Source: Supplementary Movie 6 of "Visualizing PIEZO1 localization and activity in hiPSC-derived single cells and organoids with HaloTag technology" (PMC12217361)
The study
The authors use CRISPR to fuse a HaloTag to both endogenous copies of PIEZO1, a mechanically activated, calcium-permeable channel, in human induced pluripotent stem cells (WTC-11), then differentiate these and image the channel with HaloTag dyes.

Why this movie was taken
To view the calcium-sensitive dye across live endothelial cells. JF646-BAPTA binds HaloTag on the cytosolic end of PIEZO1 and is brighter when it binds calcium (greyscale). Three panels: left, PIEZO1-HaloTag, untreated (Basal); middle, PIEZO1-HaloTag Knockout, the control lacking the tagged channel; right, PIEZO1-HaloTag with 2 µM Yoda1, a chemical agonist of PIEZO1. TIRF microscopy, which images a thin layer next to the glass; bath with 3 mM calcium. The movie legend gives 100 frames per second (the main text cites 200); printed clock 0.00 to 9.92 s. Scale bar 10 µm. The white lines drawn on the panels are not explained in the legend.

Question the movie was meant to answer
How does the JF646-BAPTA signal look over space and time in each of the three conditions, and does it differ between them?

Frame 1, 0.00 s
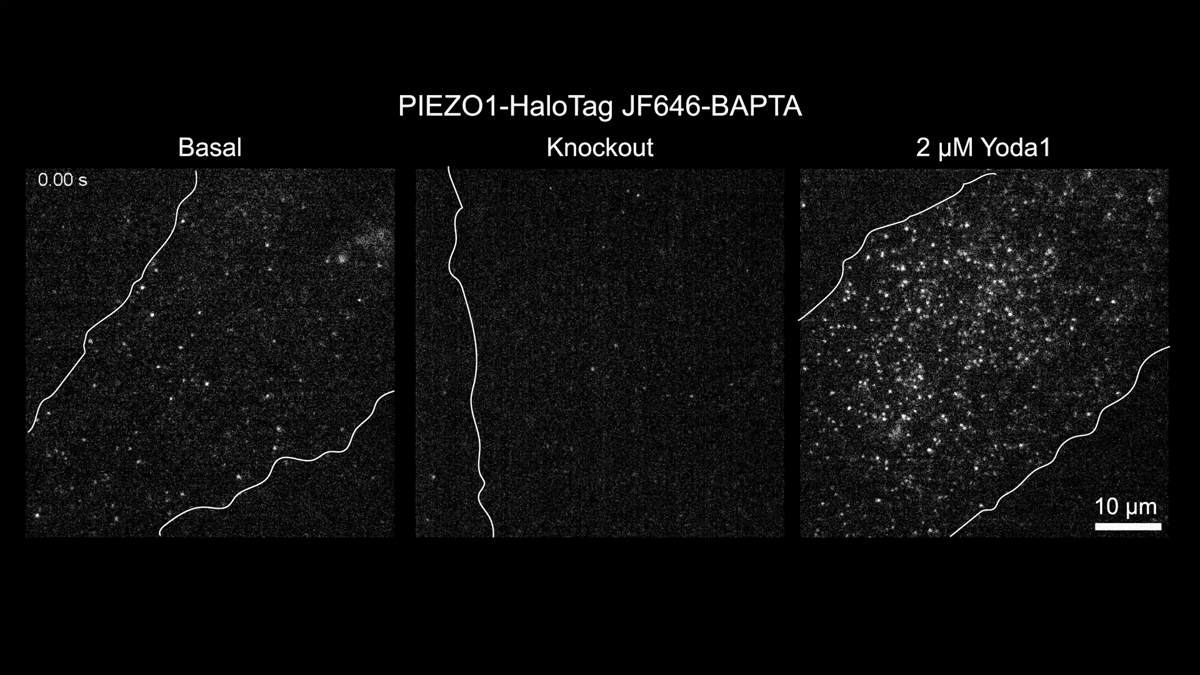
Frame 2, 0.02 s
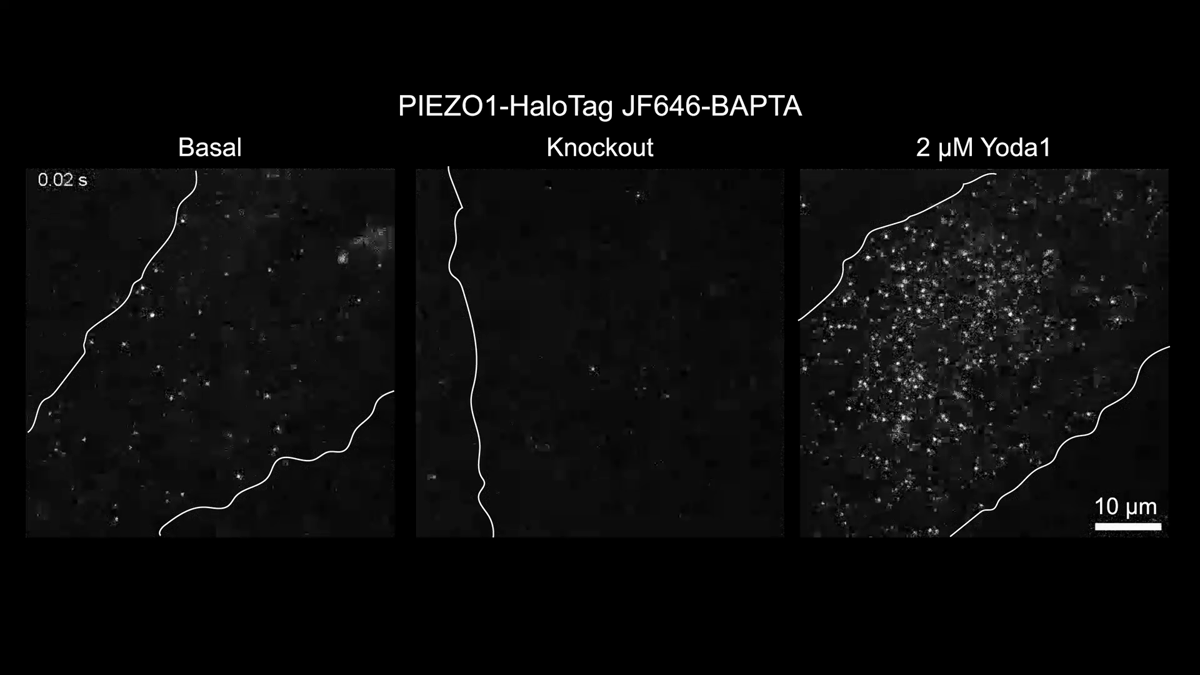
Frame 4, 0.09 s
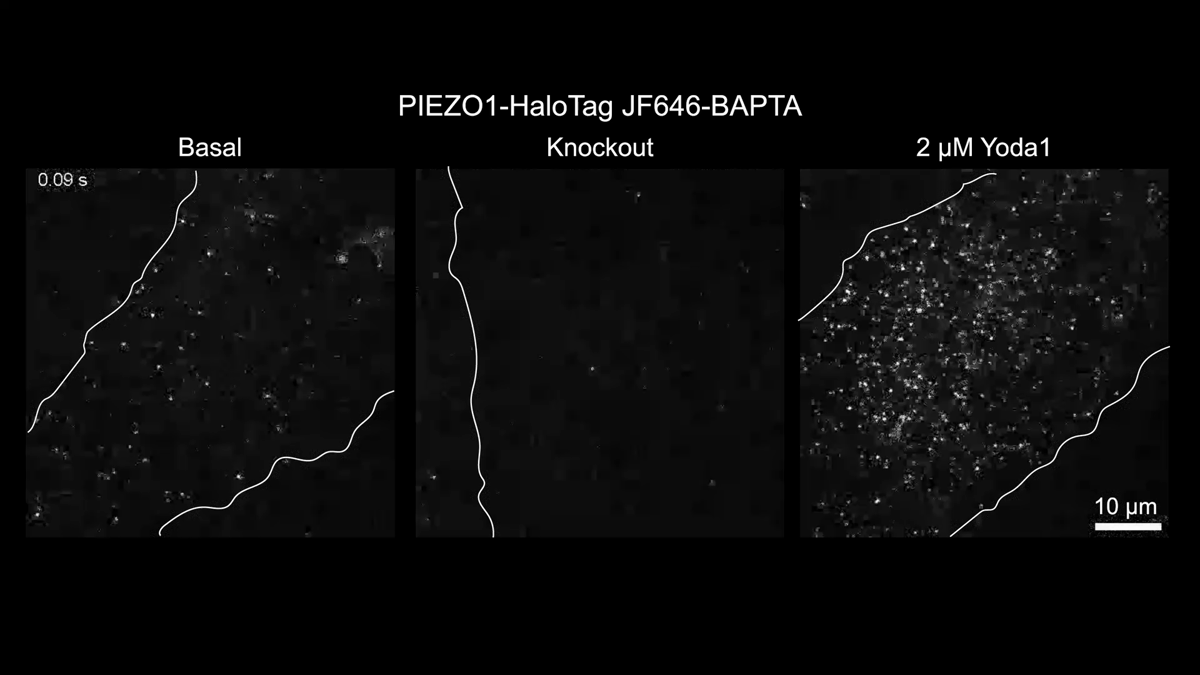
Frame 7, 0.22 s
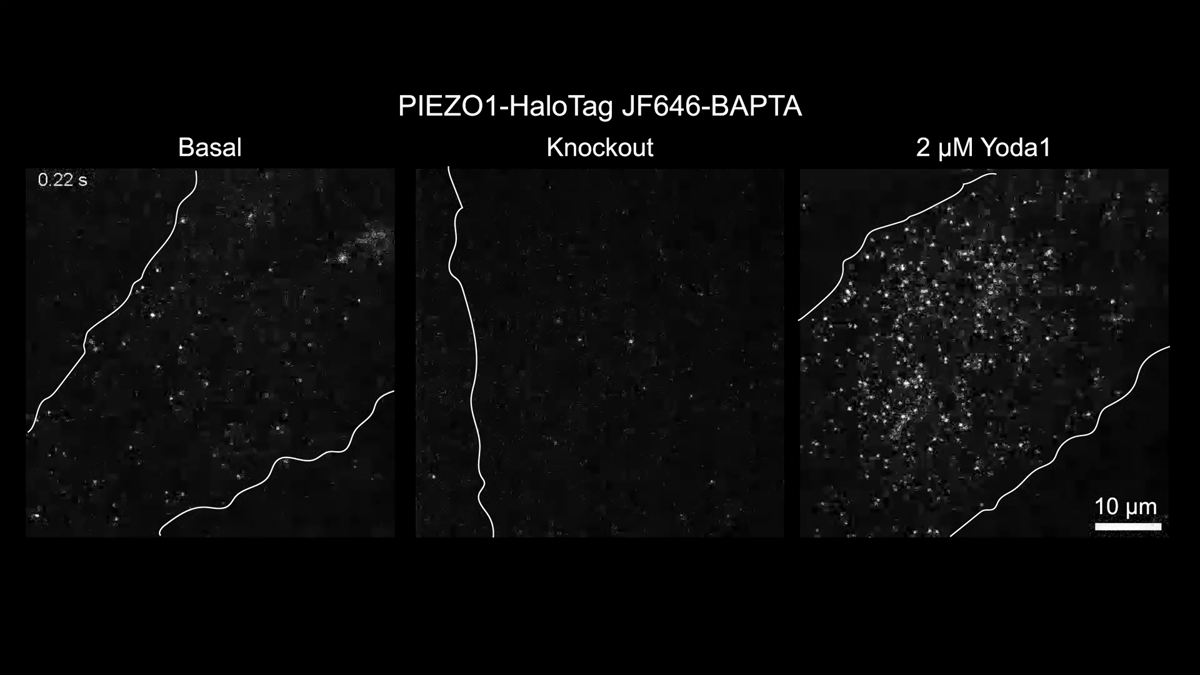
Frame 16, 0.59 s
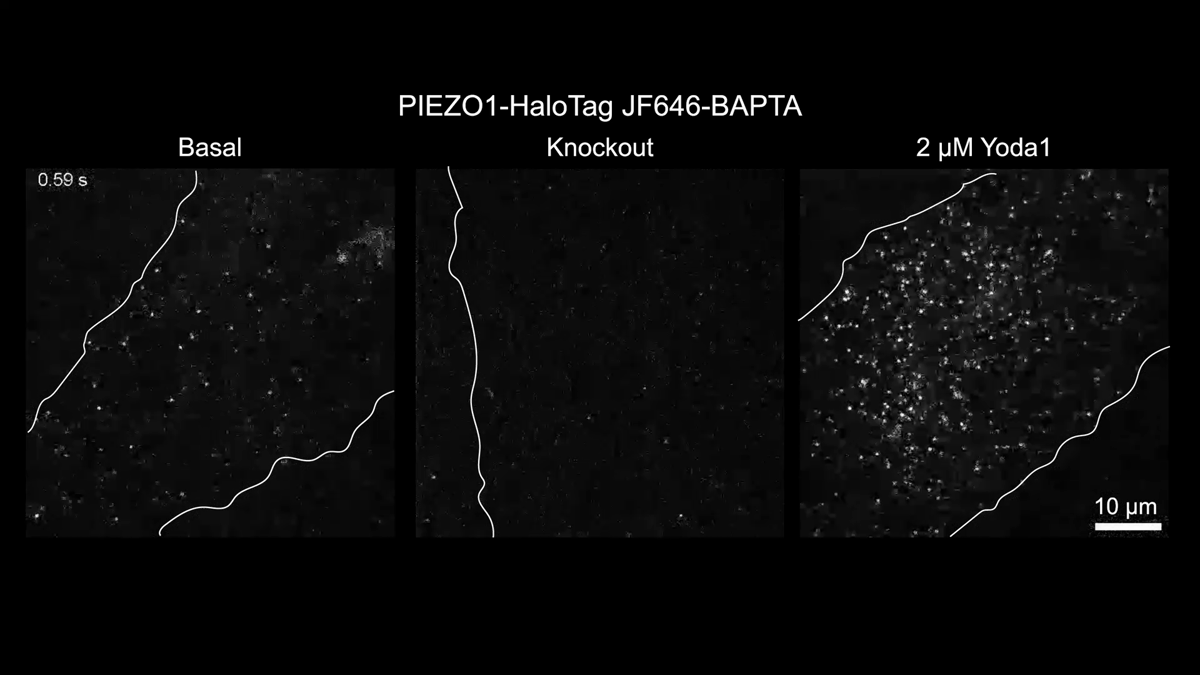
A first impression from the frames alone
Mobility may identify channel-bound dye better than flicker or brightness. In the untreated cell one punctum creeps about 1.4 µm along the cell edge and another, from about 6.6 s, wanders by tenths of a micrometre while staying bright. Lasting knockout spots do not move, although they can be as bright and can flicker. Membrane channels should diffuse and dye stuck to glass should not, so movement could separate true PIEZO1 from background spot by spot. The directed-looking creep along the edge, rather than random wandering, is a separate puzzle. Guess: it may reflect edge movement, membrane flow or cytoskeletal coupling.

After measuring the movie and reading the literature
Drifting spots suggest channels; still spots decide nothing
In one untreated cell 64 of 171 calcium-dye spot tracks drift, against 2 of 26 in one cell lacking the channel, so drift hints at real PIEZO1, but most untreated tracks stay still too, so stillness does not mark a spot as background.

The knockout comparison rests on one cell per condition and cannot be repeated in the other movies. Within that limit, the observation is real.

In the untreated cell, one punctum waits by the edge, travels about 1.3 µm in roughly 3.5 s, stops, then fades; its kymograph is a single sloping line. Another appears near 6.6 s and roams about 1 µm. Fixed bright spots in the same panel stay within 0.1 µm, so drift is not the cause.

Counted inside the cell outline, 64 of 171 untreated tracks move more than 0.25 µm, against 2 of 26 in the knockout. Matching for brightness and length leaves 1 of 24 against 9.6 expected. Merging tracks into sites leaves 55 of 128 against 2 of 22, and other cut-offs agree. Synthetic diffusing spots passed through compression were mostly recovered as mobile at D=0.03, though detection falls to 16 of 24 for the dimmest. Dim, slow knockout motion could be missed.

The interpretation is half supported. A drifting spot is probably a channel. A still spot is not thereby background: 107 of 171 untreated tracks are still, and still sites are only 19-26% as dense in the knockout. The paper's wider sample is less favourable. With 0.02 against 0.07 puncta per µm², background could be almost half of the still spots. So a large share of still spots, not a precisely known one, depends on the tagged channel. This fits the paper's near-immobile PIEZO1 class and its use of immobile puncta to read activity. What knockout spots stick to is untested.

The edge creep looks directed, since spread along the edge outgrows spread across it. But segment and axis were chosen afterwards, and random walks searched the same way are often as straight. Diffusion is enough; transport is untested without an actin, membrane or vesicle marker.

The source paper reports both mobility classes and counts knockout puncta but plots no knockout displacement. A reviewer raised stuck dye as a source of immobile signals, and the reply gave track counts. The nearest idea in print is a 2012 study that read stuck label from excess immobile spots and warned against discarding still molecules. The same two PIEZO1 classes are in print with tdTomato. What is left as new is a small displacement comparison of BAPTA spots. Several knockout cells with raw data and a second, calcium-insensitive dye would decide it.

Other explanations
1. Compression or dimness hides knockout motion (about 10%). Bright synthetic spots compressed like the movie: D=0.01 called mobile in 67-78%, D=0.03 and 0.07 in 100%, still spots 0%. Dim, flickering, short-lived ones do worse. At contrast 20: D=0.03, 23/28 mobile; 0.07, 24/27; 0.01, 15/28; still 0/26. At contrast 13-15: 16/24, 13/21, 4/21; still 1/23. So dim slow spots can be missed, but a PIEZO1-like share moving at 0.03 should still show. Original encoder unknown. Fast free dye would not form tracks and is untested.

2. Still emitters lit in turn mimic motion (about 5% for the edge track, 10% or less for the Basal population). For: a dim neighbour near the edge track. Against: smooth kymograph; with 2-px linking net >0.3 µm is 43/168 Basal and 0/31 KO. The crowded Yoda1 field (516/1010) may contain mislinks.

3. Cell-to-cell difference, not the channel (about 10%). One cell per condition cannot exclude it.

4. Edge creep is vesicle transport, membrane flow, actin flow or edge movement (about 25% combined; diffusion about 70%, lit-in-turn emitters 5%). For: squared displacement along the edge grows faster than linearly from 0.33 to 1.33 s and levels off across it. Against: a check, and segment and axis were chosen after the fact. The drawn line is fixed and no marker is present.

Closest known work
Nearest idea: PMC3458086 (PLoS One 2012, opened in passages). It says nonspecifically bound label should be immobile, measures excess immobile spots, and warns that discarding immobile molecules is no cure because receptors also stop. Differs: EGFR, affibody dyes.

Nearest biology: PMC12217361 (source, opened): same mobile/immobile split, KO counts. Differs: no KO displacement for BAPTA spots.

PMC12820997 (Biophys J 2025, opened in passages): PIEZO1-tdTomato sorted by spread against fixed cells, 40% immobile in fibroblasts, more mobile with Yoda1. Differs: the passages read do not use it to tell channel from background.

PMC13192893 (bioRxiv 2026 preprint, opened in passages): JF646-BAPTA on Orai1 blinks without gating, so flicker alone misleads. Differs: no mobility test of identity in the passages read.

PMC10769387 (source's preprint): not opened.

Left as new: the KO against Basal displacement comparison for JF646-BAPTA spots, in one field each.

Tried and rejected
Directed transport: the edge punctum is the straightest of 63 long Basal tracks but inside the Brownian range, and others score 1.4-1.7 elsewhere. Two of 335 long Yoda1 tracks score 3.81 and 2.44, above the 99th percentile in all three and in two null sets; that field is crowded, so no claim.
Knockout tracks against the reading: 4 of 35 exceed 0.25 µm. Two are dim, in the panel-edge column, and just pass; two (net 0.48 and 0.33 µm) remain inside the cell. A looser 4.5-px link gives one KO track of 0.67 µm.
My first stationary ratio (0.10-0.18) rises to 0.19-0.26 by sites, and the paper's densities allow a larger background share, so the earlier '80-90%' was withdrawn.
Dim simulations show reduced sensitivity, and 1 of 23 still spots called mobile. First simulation gave no output. Searches for directed PIEZO1 motion and mobility filtering of stuck dye found nothing closer.

